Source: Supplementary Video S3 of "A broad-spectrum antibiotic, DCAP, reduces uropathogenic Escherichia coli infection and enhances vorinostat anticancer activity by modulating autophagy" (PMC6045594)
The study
The authors test about 200 small molecules on cultured human cells by live fluorescence imaging, looking for compounds that affect autophagy, the pathway by which cells enclose and recycle their own contents. One of the compounds is DCAP, a carbazole-containing broad-spectrum antibiotic.

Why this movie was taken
It is the DCAP condition in a set of three; companion movies show vehicle (DMSO) and chloroquine, a known autophagy inhibitor used as a reference. Human osteosarcoma U2OS cells express LC3 fused to a red fluorescent protein (LC3-RFP, red), delivered by a virus; LC3 is a marker of autophagosomes. The matching figure gives 50 µM DCAP. Single panel, one red channel, inverted fluorescence microscope, 37 °C. One frame every 25 min; the printed clock runs from 00:00 to 13:45 h (the figure legend says a 12 h period). The exact moment of compound addition relative to 00:00 is not stated. No scale bar is given.

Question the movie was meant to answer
Does the distribution of LC3-RFP within cells change over time in the presence of DCAP, and if so, how?

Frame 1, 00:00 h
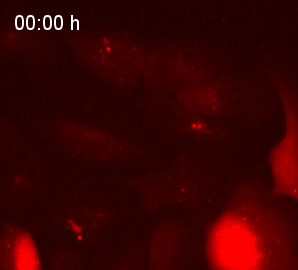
These U2OS cells run autophagy at a basal rate: LC3 is made as a soluble protein that diffuses through cytosol and nucleus, and when a phagophore forms, LC3 is conjugated to phosphatidylethanolamine and becomes anchored in its membrane. The closed autophagosome then fuses with lysosomes, which degrade the cargo and the LC3 trapped inside. Diffuse LC3-RFP therefore reports the soluble pool and puncta report mainly LC3-bearing vesicles. RFP generally tolerates acid, so some puncta may be autolysosomes. The experiment asks whether DCAP shifts this balance; more puncta could mean faster formation or blocked clearance, and this marker alone cannot separate the two.

At the clock's start, most of the LC3 looks soluble. Cells carry very different amounts, as expected from viral delivery: many are barely above background, one at the edge is evenly filled, and two have a saturated oval, probably the nucleus, where soluble LC3 is known to accumulate, beside much dimmer cytoplasm. Most visible puncta are small and sparse, and several cells gather them to one side of the nucleus, probably where lysosomes cluster. A few larger bright clumps could be autolysosomes or overexpression aggregates. This looks like modest basal autophagy, though DCAP may already be present.

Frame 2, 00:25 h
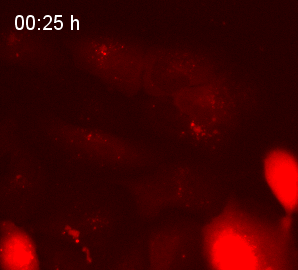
The most evident response is in cell shape: the strongly expressing cell at the edge has pulled in its spread body and become a compact teardrop with a thin trailing process. Its LC3-RFP now saturates, most likely because the same soluble pool sits in a thicker cell, since 25 minutes is short for that much new synthesis. Migration, early mitotic rounding or stress-induced contraction could each explain this, so it is not evidence for autophagy.

The vesicle pool is shifting more subtly. Several dim cells show somewhat coarser or more numerous LC3 puncta beside the nucleus, and the elongated cell has gained a few distinct ones. One upper cell now shows a nucleus darker than its cytoplasm, possibly from LC3 redistribution, though a small focus change could contribute to both effects. Vesicle clustering, new autophagosomes or slowed clearance would all fit; a DCAP effect needs this trend to persist.

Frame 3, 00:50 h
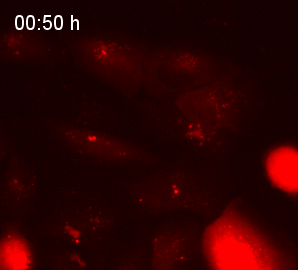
LC3 is becoming concentrated in brighter structures in some of the dim cells, and puncta overall are slightly more numerous rather than fewer. The elongated cell now carries a bright doublet beside its nucleus where it had small dots, the cell below it shows two large round puncta, and a cell at the lower edge has gained scattered ones. Homotypic fusion or clustering, growth into autolysosomes, or slowed degradation could each do this. The small puncta are too alike to match one by one across a 25-minute gap, so their turnover cannot be read. Lower background and sharper focus may add to the contrast.

In the upper cell with the dark nucleus, fine puncta have gathered into a tighter juxtanuclear patch, consistent with transport toward the centrosome along microtubules. Its nucleus remains dark, so that feature was not a one-frame flicker.

The strongly expressing edge cell has finished rounding and lost its visible trailing process. This makes migration less likely and leaves mitotic rounding or stress-induced detachment; no chromosomes are labelled to decide.

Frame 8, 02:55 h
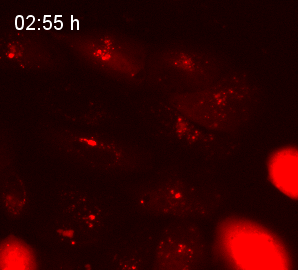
The trend has now persisted: LC3 is moving from the soluble pool onto vesicles, and these are accumulating. In most dim cells the juxtanuclear puncta grow more numerous, larger and brighter over two hours, too consistently for a focus flicker. In the elongated cell the doublet becomes one bright body, then a string of LC3 structures extends along the nuclear edge while the diffuse signal falls by roughly a third and the nucleus darkens. Lipidation drawing down soluble LC3 fits; nuclear LC3 may drain too, although in other cells it exchanges slowly with the cytosol (PMC2843706).

The two large puncta in the cell below keep their arrangement throughout. This suggests slow clearance, though acid-tolerant RFP in autolysosomes or aggregates could also last.

By 02:55 small compartments that exclude LC3 appear in two cells: a round one beside a bright punctum in that same cell, and one at the corner of the upper-left cell's spread neighbour. They look like vacuoles beginning to swell.

The edge cell stays compact for two hours without dividing, whereas a round cell in the DMSO companion becomes two daughters within 25 minutes. Normal mitosis is therefore unlikely; mitotic arrest or detachment remains possible. The brightest lower cell also retracts its pointed corner, possibly under stress.

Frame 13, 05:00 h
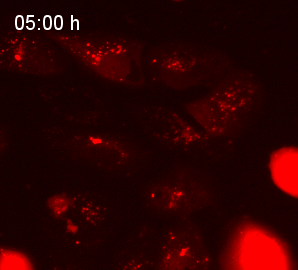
LC3-positive vesicles are still accumulating, and they are now spreading as well as clustering. In the upper cells, compact juxtanuclear patches open into many separate round puncta across the cytoplasm, and the wedge-shaped cell roughly doubles its distinct puncta between 02:55 and 05:00. Continued formation outpacing clearance fits, as would weaker vesicle tethering or transport toward the centrosome.

Two of these cells keep clear diffuse LC3 while their puncta increase, so drawdown of the soluble pool is not general; synthesis probably replenishes it.

The LC3-free compartments enlarge. One fills the space beside the nucleus of the upper-left cell's neighbour, a round one persists in the cell below the elongated one with a bright LC3 punctum at its edge, and another shows in the upper-left cell from 03:20 to 04:35. Several enclosed holes arising together look more like swollen vacuoles than thin cytoplasm. Weak bases trapped in lysosomes can swell them osmotically within hours (PMC4614855), so this would suit a lysosomal effect, but no membrane is labelled.

In the cell below the elongated one, a large punctum gives way to scattered small ones by 04:10 while a nearby clump persists, so durability varies. A dim left-edge cell elongates, then disappears as a compact, punctate body appears nearby at 04:35, probably the same cell contracting under stress.

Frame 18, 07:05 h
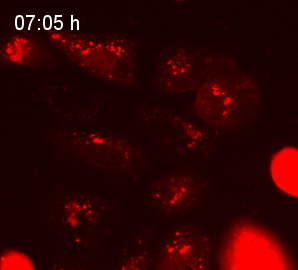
LC3-bearing vesicles are now consolidating as well as accumulating. In the wedge-shaped upper cell, dispersed puncta converge within 50 minutes into an arc beside the nucleus, then become a few large clumps; separate puncta fall by nearly half while the total LC3 in them holds or rises slightly. Inward transport followed by clustering or fusion would fit; at this resolution, tethered vesicles and merged ones look alike.

The upper-left cell steadily retracts while its puncta pack into a bright mass. Contraction concentrates existing label, so that brightening cannot all be new LC3 lipidation. Its spread neighbour also keeps many large puncta, so accumulation does not require contraction. The LC3-free compartment beside that neighbour's nucleus narrows and becomes divided, perhaps as a vacuole remodels or cytoplasm returns, and the round one in the cell below the elongated cell becomes fainter.

The compact body that appeared at 04:35 becomes smooth by 05:25, then at 05:50 collapses into a wide, faint halo that is gone by about 06:40, leaving a patch against the neighbouring puncta. Membrane rupture with leakage of soluble LC3 would fit, so this cell probably died, though lifting out of focus or engulfment is possible. The elongated cell's main clump persists, consistent with slow clearance or an aggregate; flux remains unresolved.

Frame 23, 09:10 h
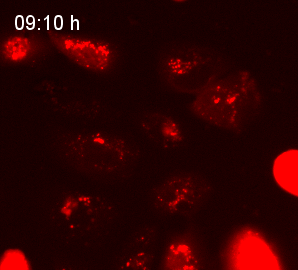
Cell contraction now affects cells already loaded with LC3 vesicles. The lower cell with bright puncta draws in by 08:20, packing them against its nucleus. The upper-left cell's spread neighbour and the middle cell then shorten abruptly between 08:45 and 09:10. In that neighbour, accumulation came hours before contraction, so the order fits vesicle overload or drug stress leading to loss of spreading, though it does not prove cause. Its latest brightening probably reflects packing and greater thickness more than new lipidation. Its LC3-free compartment closes by 08:20, before the main contraction, and the round one in the cell below the elongated cell has nearly vanished too, consistent with vacuole collapse or cytoplasm flowing back.

Spread cells keep their vesicle load. The elongated cell's main clump endures, and the upper cell's puncta tighten into a juxtanuclear cluster beside a nucleus that stands out dark again from about 08:20. DCAP carries a basic amine on a hydrophobic carbazole, so lysosomal trapping that impairs clearance is plausible. Lysosomotropic drugs and ionophores can also make cells attach LC3 directly to single-membrane endolysosomes (PMC9082624), so some puncta need not be autophagosomes; LC3-RFP cannot tell these apart.

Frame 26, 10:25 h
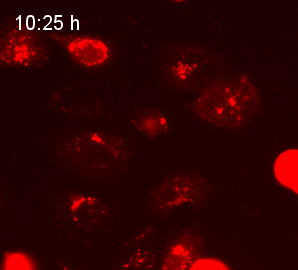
LC3 vesicles stay abundant even as some cells spread again, so the load is not just an effect of contraction. The upper-left cell holds its compact mass until 09:35, then re-extends by 10:00 and resolves it into many discrete, large puncta. The lower cell also partly re-spreads while its vesicles consolidate into one large clump with scattered puncta around it. Contraction is therefore reversible in some cells.

The upper-left cell's neighbour keeps rounding, leaving a thin tail, and its vesicles crowd into a ring, probably around a nucleus that retains soluble LC3. The middle cell also rounds up. The cell below the elongated one stays spread but draws in its lower border, becoming crescent-shaped by 10:00 with puncta lined along the concave side.

The brightest lower cell leaves the field within 25 minutes. A saturated rounded body at the lower edge by 10:00 may be the same cell, detached and displaced.

The elongated cell's clump and the wedge-shaped cell's two clumps persist, the latter holding an almost constant spacing, consistent with slow clearance or aggregates; flux remains unresolved.

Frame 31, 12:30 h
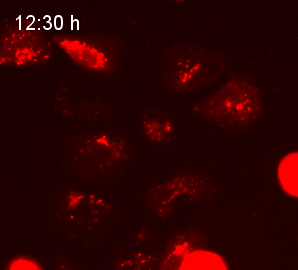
The LC3 vesicle load holds the plateau it had reached by about 07:05: cells rearrange what they have rather than gain much more, apart from a modest further gain in the elongated cell. The upper-left cell's neighbour is tightest at 10:50, then lengthens into a spindle with a faint cytoplasmic fringe by 12:30, so its contraction is also at least partly reversible. As it spreads, its perinuclear ring opens and the vesicles gather along one side and toward the tapered end, still large and crowded. Packing alone therefore does not explain its load.

In the wedge-shaped cell, the two main clumps keep their distance until 11:15, then close it by about a quarter, mostly between 11:40 and 12:05, yet stay separate through 12:30, which suggests transport or tethering without merging. The upper cell's cluster loosens into coarse bodies lined up beside its darker nucleus. The middle cell relaxes slightly at 10:50, with its diffuse signal fainter and its puncta more distinct, then rounds again by 11:40 as the diffuse signal recovers. That reversal points to thickness, not lasting lipidation.

The elongated cell's main clump persists. Slow clearance still fits, but long-lived autolysosomes or aggregates remain possible.

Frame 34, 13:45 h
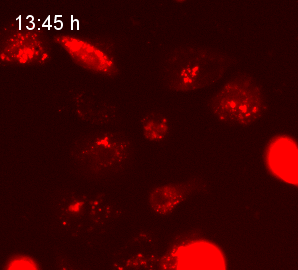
The cells end the recording with a sustained LC3 vesicle load, still rearranging it while some change shape. The crescent-shaped cell above the saturated lower body, the one below the elongated cell, draws in its lobes, mostly between 12:55 and 13:20, leaving a compact body with a faint tail; its puncta gather round a dimmer centre, probably the nucleus. The wedge-shaped cell loses its pointed process, yet its two main clumps stay distinct as smaller bodies coarsen around them. The upper cell's cluster tightens, and the elongated cell's clump persists. The slightly higher background at 13:45 means the last brightening need not be new LC3.

The middle cell's diffuse signal steps up at 12:55 as it becomes almost circular, as expected from a thicker cell. The saturated edge cell moves inward, still rounded and undivided.

Overall, LC3 shifts toward larger, persistent puncta during DCAP exposure. Over the same clock the DMSO companion stays mostly diffuse with only a handful of bright puncta, while the chloroquine companion also accumulates many, so the shift is probably a drug response and resembles a block in lysosomal clearance. It differs from the chloroquine field, whose puncta are smaller and more scattered. A flux or lysosomal assay is still needed to separate impaired clearance from induction.

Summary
U2OS cells hold LC3 as a soluble pool and attach it to lipid as autophagosomes form; lysosomal fusion then clears the vesicles and the LC3 inside. LC3-RFP therefore reports the balance between formation and clearance.

At 00:00 the dim cells show mostly diffuse LC3 with sparse, small puncta, consistent with modest basal autophagy. By 00:50 several carry coarser or brighter structures, and through 02:55 to 05:00 puncta accumulate beside nuclei and then spread. Bright puncta outside the saturated cells rise from about 6 to about 50 by 05:00. By 07:05 many cells hold large, crowded puncta, and the load then stays on a plateau to 13:45 while vesicles repeatedly cluster and disperse, probably through transport, tethering or fusion. Some cells keep diffuse LC3, so the soluble pool is not uniformly exhausted.

From 02:55, LC3-free compartments, probably swollen vacuoles, open in at least three cells and mostly close by 08:20. Several loaded cells contract and some re-extend; one small cell contracts by 04:35 and probably ruptures at 05:50. One strongly expressing cell rounds by 00:50 and stays round. Shape change concentrates label, but cells that stay spread also gain puncta.

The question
Yes: in the presence of DCAP, LC3-RFP redistributes from a mostly diffuse pattern with small puncta to many larger, persistent puncta, often juxtanuclear. Comparing 00:00 and 00:50 with 07:05, 10:25 and 13:45 shows this, most convincingly in the spread upper-left neighbour at 07:05 and the wedge-shaped cell. The timing and extent vary between cells, and saturated cells cannot be scored.

The companion movies make a DCAP effect likely. The DMSO field never shows more than about five equally bright puncta and keeps diffuse LC3; the chloroquine field accumulates puncta over a similar period, from about 21 to 113. These are single fields with different expression, and addition time is unknown. The mechanism is answered only partly, since LC3 alone cannot separate more formation from blocked clearance. In the SQSTM1-RFP companion, puncta of this autophagy cargo receptor also increase under DCAP, which favours impaired clearance, although that reporter is overexpressed and has no vehicle control here. LC3 attachment to damaged endolysosomes, which lysosomotropic drugs and ionophores can cause (PMC9082624), is a further possibility.

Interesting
First, the LC3-free compartments appear within about three hours, while LC3 puncta are still increasing, and one has a bright LC3 punctum at its edge. In other cells, trapped weak bases swell acidic organelles, and quinacrine raises both LC3-II and SQSTM1 (PMC4614855), so DCAP, a basic amine, may act similarly. Confidence that they are vacuoles is moderate, in their identity low. LAMP1, a pH probe and bafilomycin pretreatment would test it.

Second, contraction is partly reversible: the upper-left cell is compact at 07:05 and spread by 10:25, and its neighbour goes from rounded at 10:25 to spindle-shaped at 13:45. Sublethal stress affecting adhesion or actomyosin could explain this. I am confident of the shape changes, not the cause. Imaging a membrane marker, focal adhesions and a death dye with and without DCAP would test it.

Third, nuclear LC3 differs between cells and with time: the upper cell's nucleus is darker than its cytoplasm at 00:50, indistinct around 06:40 and dark again from 08:20, while its neighbour's probable nucleus remains filled at 07:05. In other cells the nuclear pool exchanges slowly, does not depend on active export and is also enriched for non-lipidated LC3 G120A (PMC2843706), so export or lipidation alone is a weak explanation; cell thickness and focus could contribute. A DNA label with optical sectioning would decide.

Fourth, some clumps endure, including the elongated cell's from about 00:50 or soon after. The lower-left cell has one at 00:00, so not all need be drug-induced. They may be autolysosomes or aggregates; confidence in their identity is low. LAMP1 and p62 staining, tandem RFP-GFP-LC3 and correlative electron microscopy could decide.

